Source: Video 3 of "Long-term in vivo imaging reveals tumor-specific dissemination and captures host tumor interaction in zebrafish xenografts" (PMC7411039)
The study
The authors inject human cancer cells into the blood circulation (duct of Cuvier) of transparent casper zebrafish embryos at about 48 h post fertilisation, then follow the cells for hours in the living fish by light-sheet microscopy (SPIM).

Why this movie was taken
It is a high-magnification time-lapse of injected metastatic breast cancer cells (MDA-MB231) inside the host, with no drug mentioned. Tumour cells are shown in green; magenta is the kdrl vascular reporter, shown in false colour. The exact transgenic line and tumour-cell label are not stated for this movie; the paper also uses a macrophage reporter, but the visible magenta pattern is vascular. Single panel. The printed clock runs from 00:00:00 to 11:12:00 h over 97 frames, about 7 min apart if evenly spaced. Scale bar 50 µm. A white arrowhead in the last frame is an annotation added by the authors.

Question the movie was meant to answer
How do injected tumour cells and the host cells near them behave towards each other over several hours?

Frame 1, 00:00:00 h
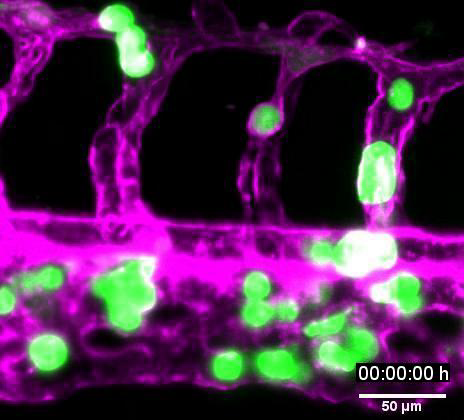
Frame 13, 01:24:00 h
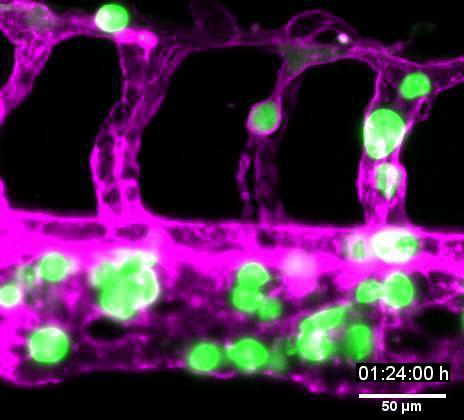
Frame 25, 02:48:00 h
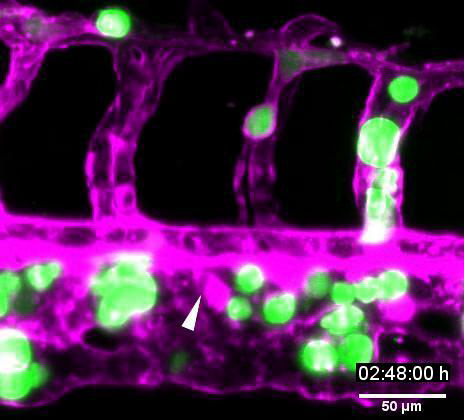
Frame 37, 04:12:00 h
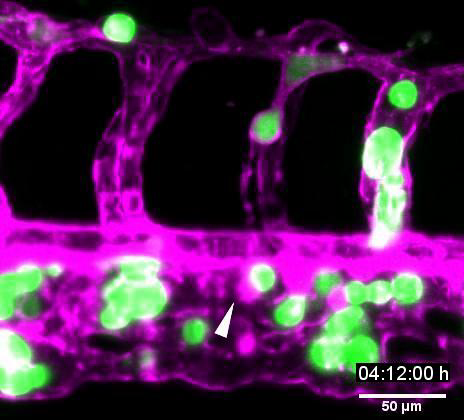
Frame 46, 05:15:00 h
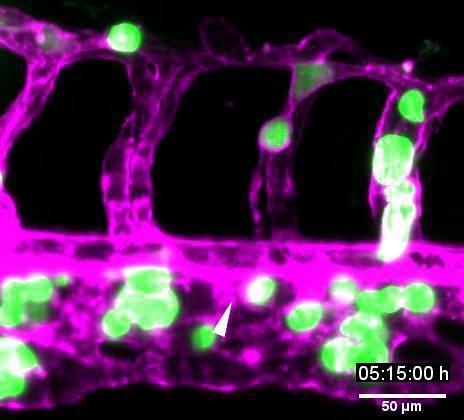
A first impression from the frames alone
A faint wedge of tumour label at a vessel junction brightens steadily and becomes more compact. Seen: a faint triangular tumour-labelled body fills the junction at the start. It grows steadily brighter for 11 h and becomes a narrower, teardrop-shaped body. The earlier summary estimated roughly a ninefold rise in total signal, against about half for the round cell directly below. Neighbouring tumour cells show no comparable rise. Inference: a spread cell that only rounds up should keep its total label. The options are a deep cell moving into focus, rising expression in a recovering cell, or endothelium or a resident phagocyte taking up tumour material. Uptake of label by junctional endothelium would be unexpected and is the most interesting option.

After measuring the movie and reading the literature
A dim cell slowly brightens inside a vessel
In one living zebrafish, one faint flat body wedged where two small vessels meet grew about six-fold brighter on screen over 11 hours while pulling in its arms; it may be a dim human cancer cell regaining its green label, but neither its identity nor the cause was tested.

What would decide the cause could not be tested: there is no z-stack, no raw intensity and no nuclear or species marker, and the other movies cannot show such a body. What follows rests on one body in one fish.

Injected breast cancer cells lodge in the narrow trunk vessels. One green body sits where the middle intersegmental vessel meets the dorsal longitudinal vessel. It begins as a faint three-armed mould of the junction, loses its left arm within about two and a half hours, pulls in the right arm at about 4.2-5.5 h and ends as a compact teardrop.

The brightening is real on screen. Integrated and core green rise six-fold, not ninefold. The rise is smooth, starts before the arm retracts and goes on at nearly constant area, so compaction is not the main cause. None of five tracked neighbours has a comparable rise in mean brightness (1.00 to 1.24-fold), but only the round cell below is nearly unsaturated, and it gains 1.55-fold in total. A second faint body at the next junction shows no trend.

Optics explain part of it at most. Vessel label around the wedge rises 1.3 to 1.5-fold while that of the upper field falls, which speaks for some local gain. It does not approach six-fold, and vessel sharpness does not change. Movement of the body alone in depth remains possible. The true factor is unknown because display scaling is unknown.

The exciting reading was uptake of tumour label by vessel-lining cells. The gain about equals the whole signal of the neighbouring tumour cell, which brightens rather than fades; visible particles carry 4-9% of the gain; the label is diffuse, and the body develops a free, rounded edge inside the vessel outline. A distant source is not excluded. The simplest account is a weakly labelled human cell accumulating its own fluorescent protein, at about 58%. Steady synthesis is not shown: the curve is as well fitted by an exponential when the total is used, and it accelerates. Why the cell began dim is unknown.

The paper uses this movie for another event and does not report the wedge; it does show a breast cell changing shape in such a vessel. The nearest opened study found stable bulk GFP in this cell type. What remains is a single-body time course: a small curiosity, scored low.

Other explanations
(a) Depth or optical change, including local gain or entry into a truncated z range: no z data, and the field drifts by about 85 px. For: local magenta rises 1.3-1.5-fold while field magenta falls. Against: that is well short of six-fold; magenta sharpness is flat; the green edge widens instead of sharpening (3-6 to 7-8 px, partly a brightness effect); the neighbour on the same vessel gains x1.55 only. Movement of the body alone within the lumen, or thickening of a very thin body, is not excluded. About 20%.
(b) Uptake by junctional endothelium (first reader's favoured option): the early T-like shape fits. Against: the gain, about 180 thousand display units, is about equal to the entire round cell (173-181 thousand); that cell gains rather than fades; no clear steps except a 16-level jump at the last frame; nearby puncta carry a median of 7 thousand and at most 16 thousand units (4% and 9% of the gain); diffuse signal and a free edge. A remote donor or many unseen small particles is not excluded, and display units are not linear. About 7%.
(c) Phagocyte with tumour material: same arguments; puncta do touch the body. About 7%.
(d) Label in stagnant plasma: fits the early lumen mould; the convex retracting edge speaks against it. About 3%.
(e) Autofluorescence of a dying cell or bleed-through: magenta rises little and the body does not fragment. About 5%.
(f) Compaction alone cannot be the main cause: most of the rise happens at nearly constant area.

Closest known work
Nearest opened paper: PMC10353338 (passages read), GFP-expressing MDA-MB-231 cells in zebrafish: GFP per cell stable in culture over days, tumour GFP not significantly raised at day 3, DiI apparently transferred to host tissue. Same cell type and host; bulk measures. PMC7411039 (source, opened): same cells and vessels, shape change in Figure 1c, no label rise. Title and abstract only, not opened: PMC4448148 (vesicle uptake between tumour cells in living mice), PMC8222393 (endothelial remodelling and extravasation). What is left as new is only a single-body 11 h time course of rising label in an arrested, retracting body. Eight searches of open titles and abstracts showed no matching report; that is weak evidence of absence.

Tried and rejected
First ROI failed to find the wedge early and fused it with other objects later. Second cut the right arm in early frames; a wider one gave the same x6. Wide masks at frames 13-21 and some later frames include part of a punctum. Offset and gamma sensitivity tested. Edge width is confounded by brightness. The ninefold estimate was not reproduced. My earlier statements that junction magenta stays level and that the gain exceeds the whole neighbouring cell were too strong: magenta rises 1.3-1.5-fold and the gain about equals that cell. The claim of linear rise was also narrowed.

